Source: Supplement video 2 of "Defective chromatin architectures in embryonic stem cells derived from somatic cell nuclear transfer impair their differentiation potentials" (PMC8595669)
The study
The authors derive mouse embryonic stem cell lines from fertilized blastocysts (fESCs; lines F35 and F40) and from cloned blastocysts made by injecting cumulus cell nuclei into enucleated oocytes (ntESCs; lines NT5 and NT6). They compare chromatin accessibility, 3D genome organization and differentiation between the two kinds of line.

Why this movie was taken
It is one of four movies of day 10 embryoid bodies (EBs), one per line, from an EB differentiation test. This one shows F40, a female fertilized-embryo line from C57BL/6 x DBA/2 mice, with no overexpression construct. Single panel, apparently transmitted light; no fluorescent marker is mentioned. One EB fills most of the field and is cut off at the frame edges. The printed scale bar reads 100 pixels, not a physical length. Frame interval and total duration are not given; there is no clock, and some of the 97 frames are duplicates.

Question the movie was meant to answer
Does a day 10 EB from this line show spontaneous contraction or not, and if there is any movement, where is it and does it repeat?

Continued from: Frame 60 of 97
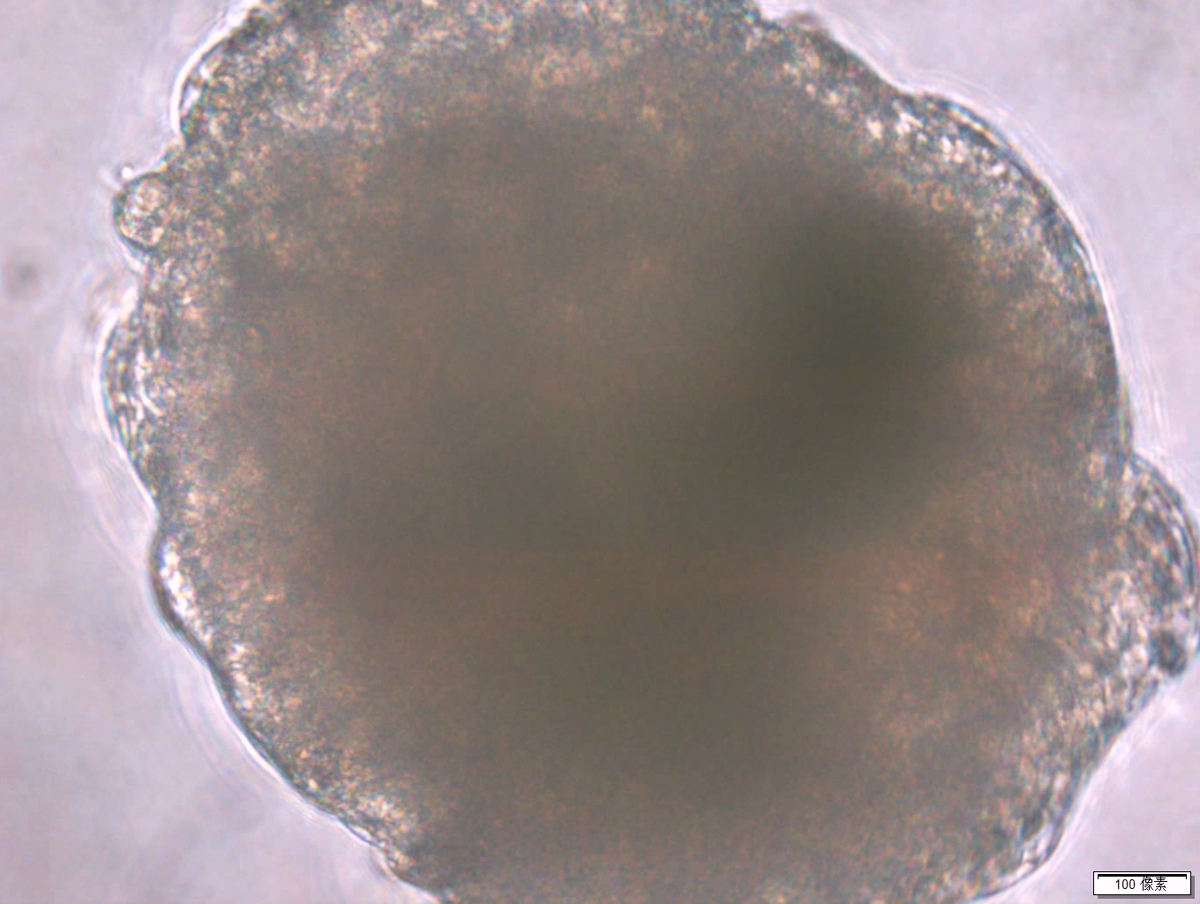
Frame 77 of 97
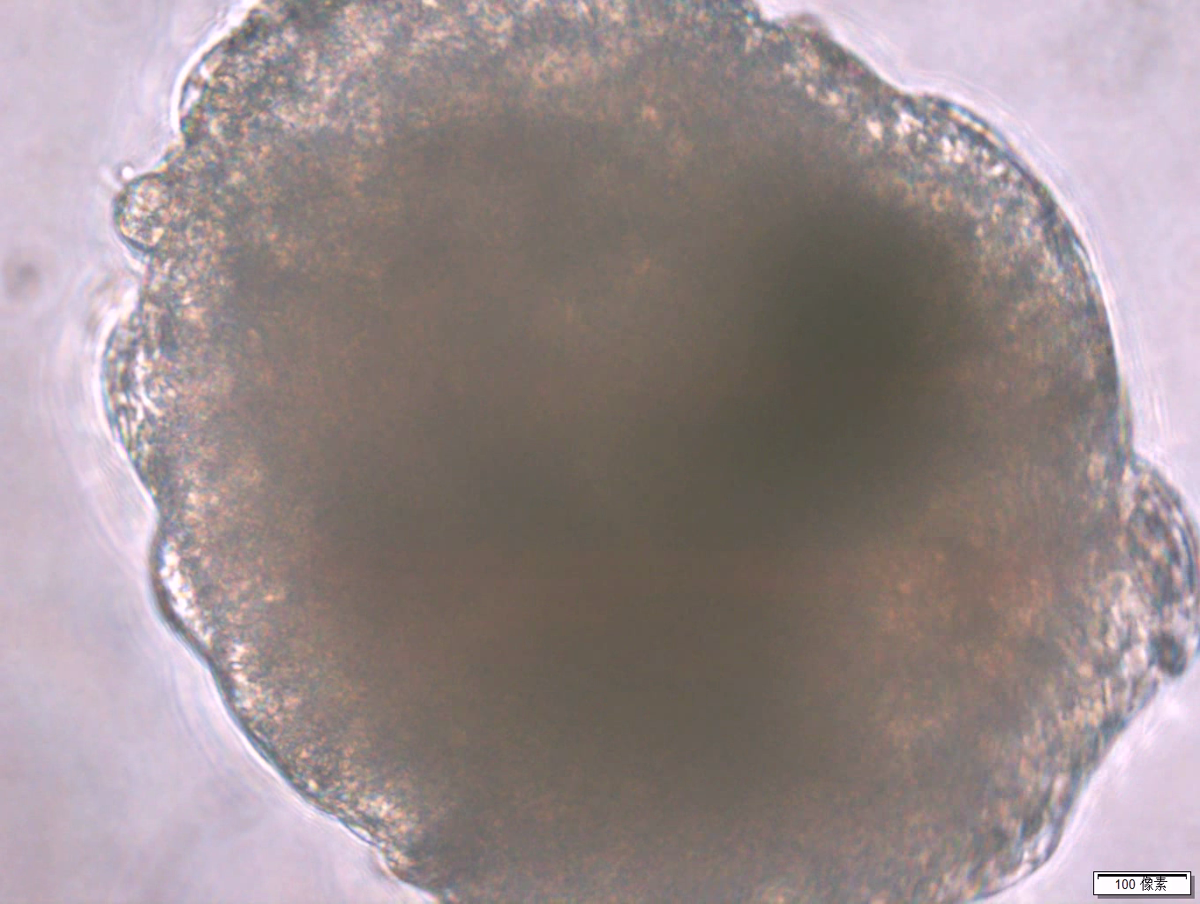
The EB keeps beating from the same flank, and one twitch pattern still recurs: the current pull resembles that at frame 60, with granular cells streaking along the flank and inward and the dark spot reappearing inside it. The same coupled group of cells, probably cardiomyocytes, is therefore likely shortening in much the same way each time.

After the frame 60 beat the flank recoils at frame 63 and rests from about frame 65 to frame 68. At frame 69 the granular cells streak while the tissue has barely left its resting place, just as at earlier onsets, so a beat starts there. Its peak is missing: the next image, repeated over frames 70 to 72, already shows the last trace of recoil. This is best read as a full beat whose middle was not recorded, rather than a weak or failed contraction, although its size cannot be measured.

The pull now under way starts about eight frames after that one, in line with earlier beats, so the pacemaker has neither skipped nor slowed. Calcium is probably cleared and the membrane brought back to threshold on the same schedule each time. The lobe regains its resting form, and the far margin and bud stay still.

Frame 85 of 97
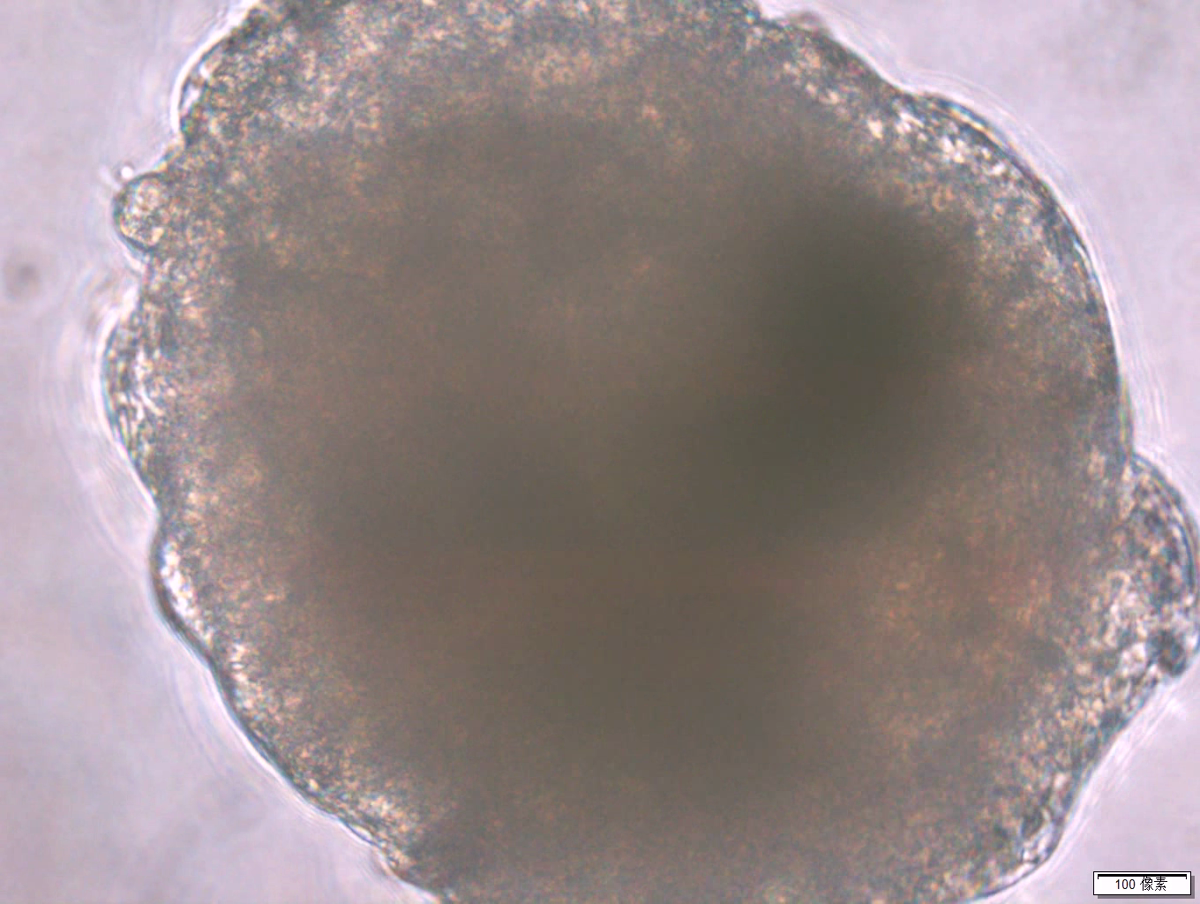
The EB completes another beat cycle from the same flank and starts the next, with no lasting change in its tissue. After the pull at frame 77, the granular cells below the lobe are still smeared one frame later, now in recoil, and are sharp and almost at rest by frame 79. They hold their resting arrangement from frame 80 to frame 83, then streak again at frame 84. These onsets are about seven frames apart, within the earlier range, so the pacemaker keeps its pace.

In the current frame the grains are sharper yet displaced almost as far as in the fullest earlier beats, and the dark spot inside the flank is visible, so the twitch is probably near peak shortening, before calcium clearance lets myosin release. The lobe recovered its resting outline between pulls and the far margin and bud stay still, consistent with a localized, electrically coupled cardiomyocyte group pulling on elastic passive tissue, though those cells remain unidentified.

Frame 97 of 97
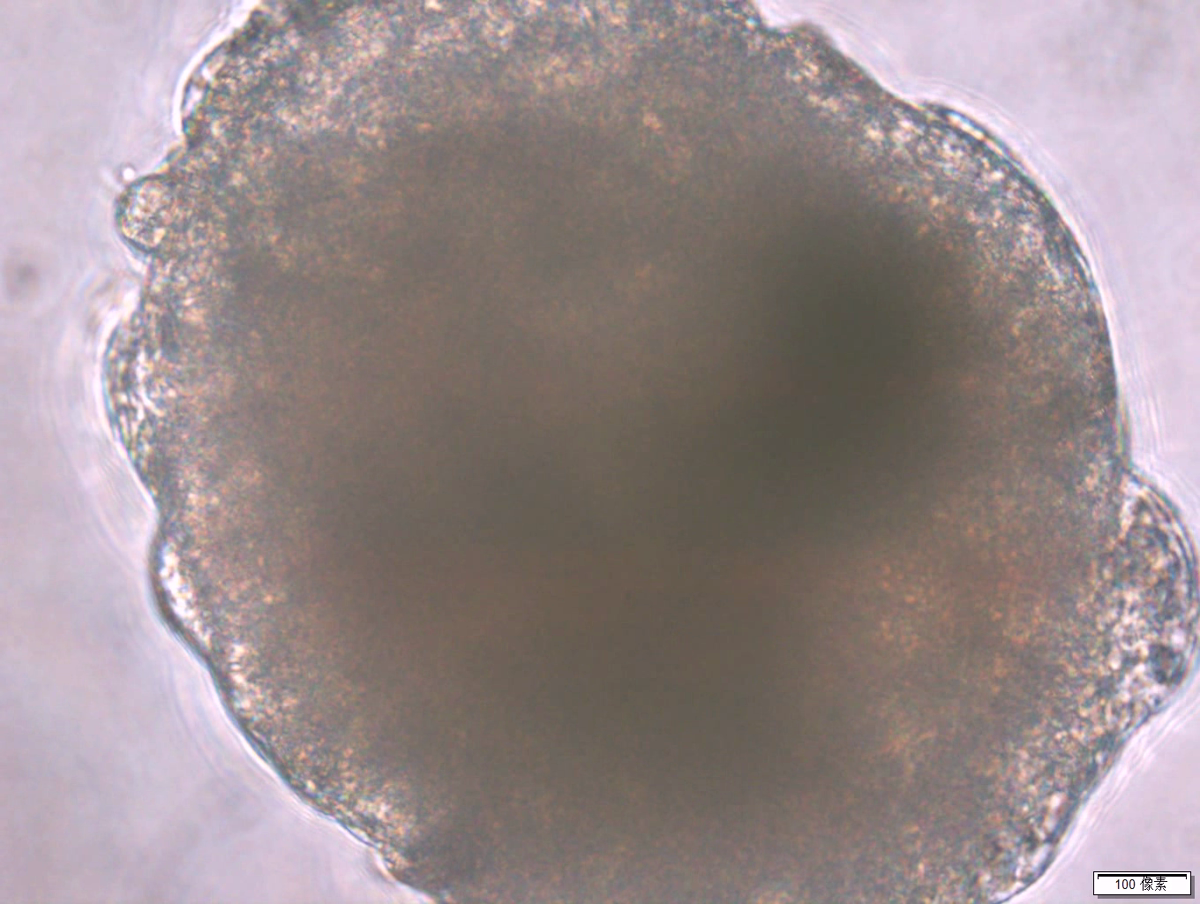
The EB completes two more recoils and one new beat, and ends the movie relaxed. The flank falls back from the frame 85 peak within about two frames and is at rest by frame 89. At frame 90 the granular cells streak as a new pull begins; that same image is repeated to frame 92, so the pull is not actually prolonged. At frame 93 the flank is displaced by most of its full excursion, with the dark spot inside it visible. About six sevenths of that is undone by the next frame, and the remainder settles over one or two more as the lobe's outline rounds out. The return therefore has a fast phase and a short tail. Calcium clearance probably frees most myosin quickly, while the last tension and viscous tissue yield more slowly.

Allowing for the repeated image, this last beat keeps the earlier spacing of seven to eight frames. This day 10 EB thus contracts repeatedly, without visible fatigue, and most strongly at one flank; the far margin and bud barely move. A self-paced, coupled cardiomyocyte patch is the likeliest source, though its cells and calcium were never seen.

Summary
Cardiomyocytes in an embryoid body (EB) can pace themselves. Membrane depolarization raises calcium, actin-myosin shortens, and gap junctions recruit neighbours; calcium clearance and elastic recoil restore length. That is probably the system at work here, though no cardiomyocyte was identified.

The EB is already contracted at frame 1, recoils at frame 3 and is relaxed by frame 5. New pulls then begin near frames 9, 16, 23, 30, 39, 46, 54, 60, 69, 77, 84 and 90. Every tenth image is shown three times in place of missing frames. If each such image belongs to the last of its three slots, all 13 beats fall on one even rhythm of about 7.6 frames. Each beat then has the same course: an abrupt pull within about one frame, about one frame near the peak, a recoil of about one frame with a short tail, and then rest. The peak of the beat at frame 69 was lost. Each pull draws the lobe and granular flank along and inward by about 2% of the EB's width. The far margin and bud barely move. The EB ends relaxed at frame 97, nearly in its frame 7 form, without visible fatigue.

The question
Yes: this day 10 F40 EB shows repeated movement best explained by spontaneous contraction. In other mouse EBs contractile areas also appear within about 10 days (PMC10339090). Movement is strongest at the lobed flank and the margin below it; the border above moves about half as far, and movement fades toward the far side. Frames 1, 24 and 77 show displaced or moving tissue, frames 7 and 97 show rest, and there are about 13 episodes, including the one under way at frame 1. The movie answers clearly whether movement occurs, where it is strongest and whether it repeats. It answers only partly what causes it, because neither cell identity nor calcium is visible. Beat rate in time cannot be given without a frame interval, and one EB cannot represent the line.

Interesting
1. The rhythm is more regular than it looks. Apparent long displacements near frames 30, 60 and 90, and brief ones near 9, 39 and 69, arise because four beats take about 30 frames while an image is repeated every 10. The F35 and NT5 movies repeat images at the same positions, and no separate stretches of this movie are identical, so grouped pacemaking or a looped clip is unlikely. I am fairly sure of this, provided frames were otherwise evenly spaced. Raw timestamped video would settle it and give the rate.

2. Much of the wider movement looks like the EB rocking about its still far side, so force reaches beyond the lobe. Rocking alone would not move the flank about twice as far as the border directly above it, so tissue between them is probably squeezed or shortens. Passive dragging, a broader active sheet or a source beyond the cut-off edge are all possible. Calcium mapping with displacement tracking, then cardiac troponin T staining, could locate the source.

3. The flank repeatedly follows a similar path and recovers its form, suggesting one dominant pacemaker in elastic tissue. Confidence is moderate. Voltage mapping could find where beats start; blebbistatin should stop movement while sparing electrical activity, and gap-junction block should fragment the beat.

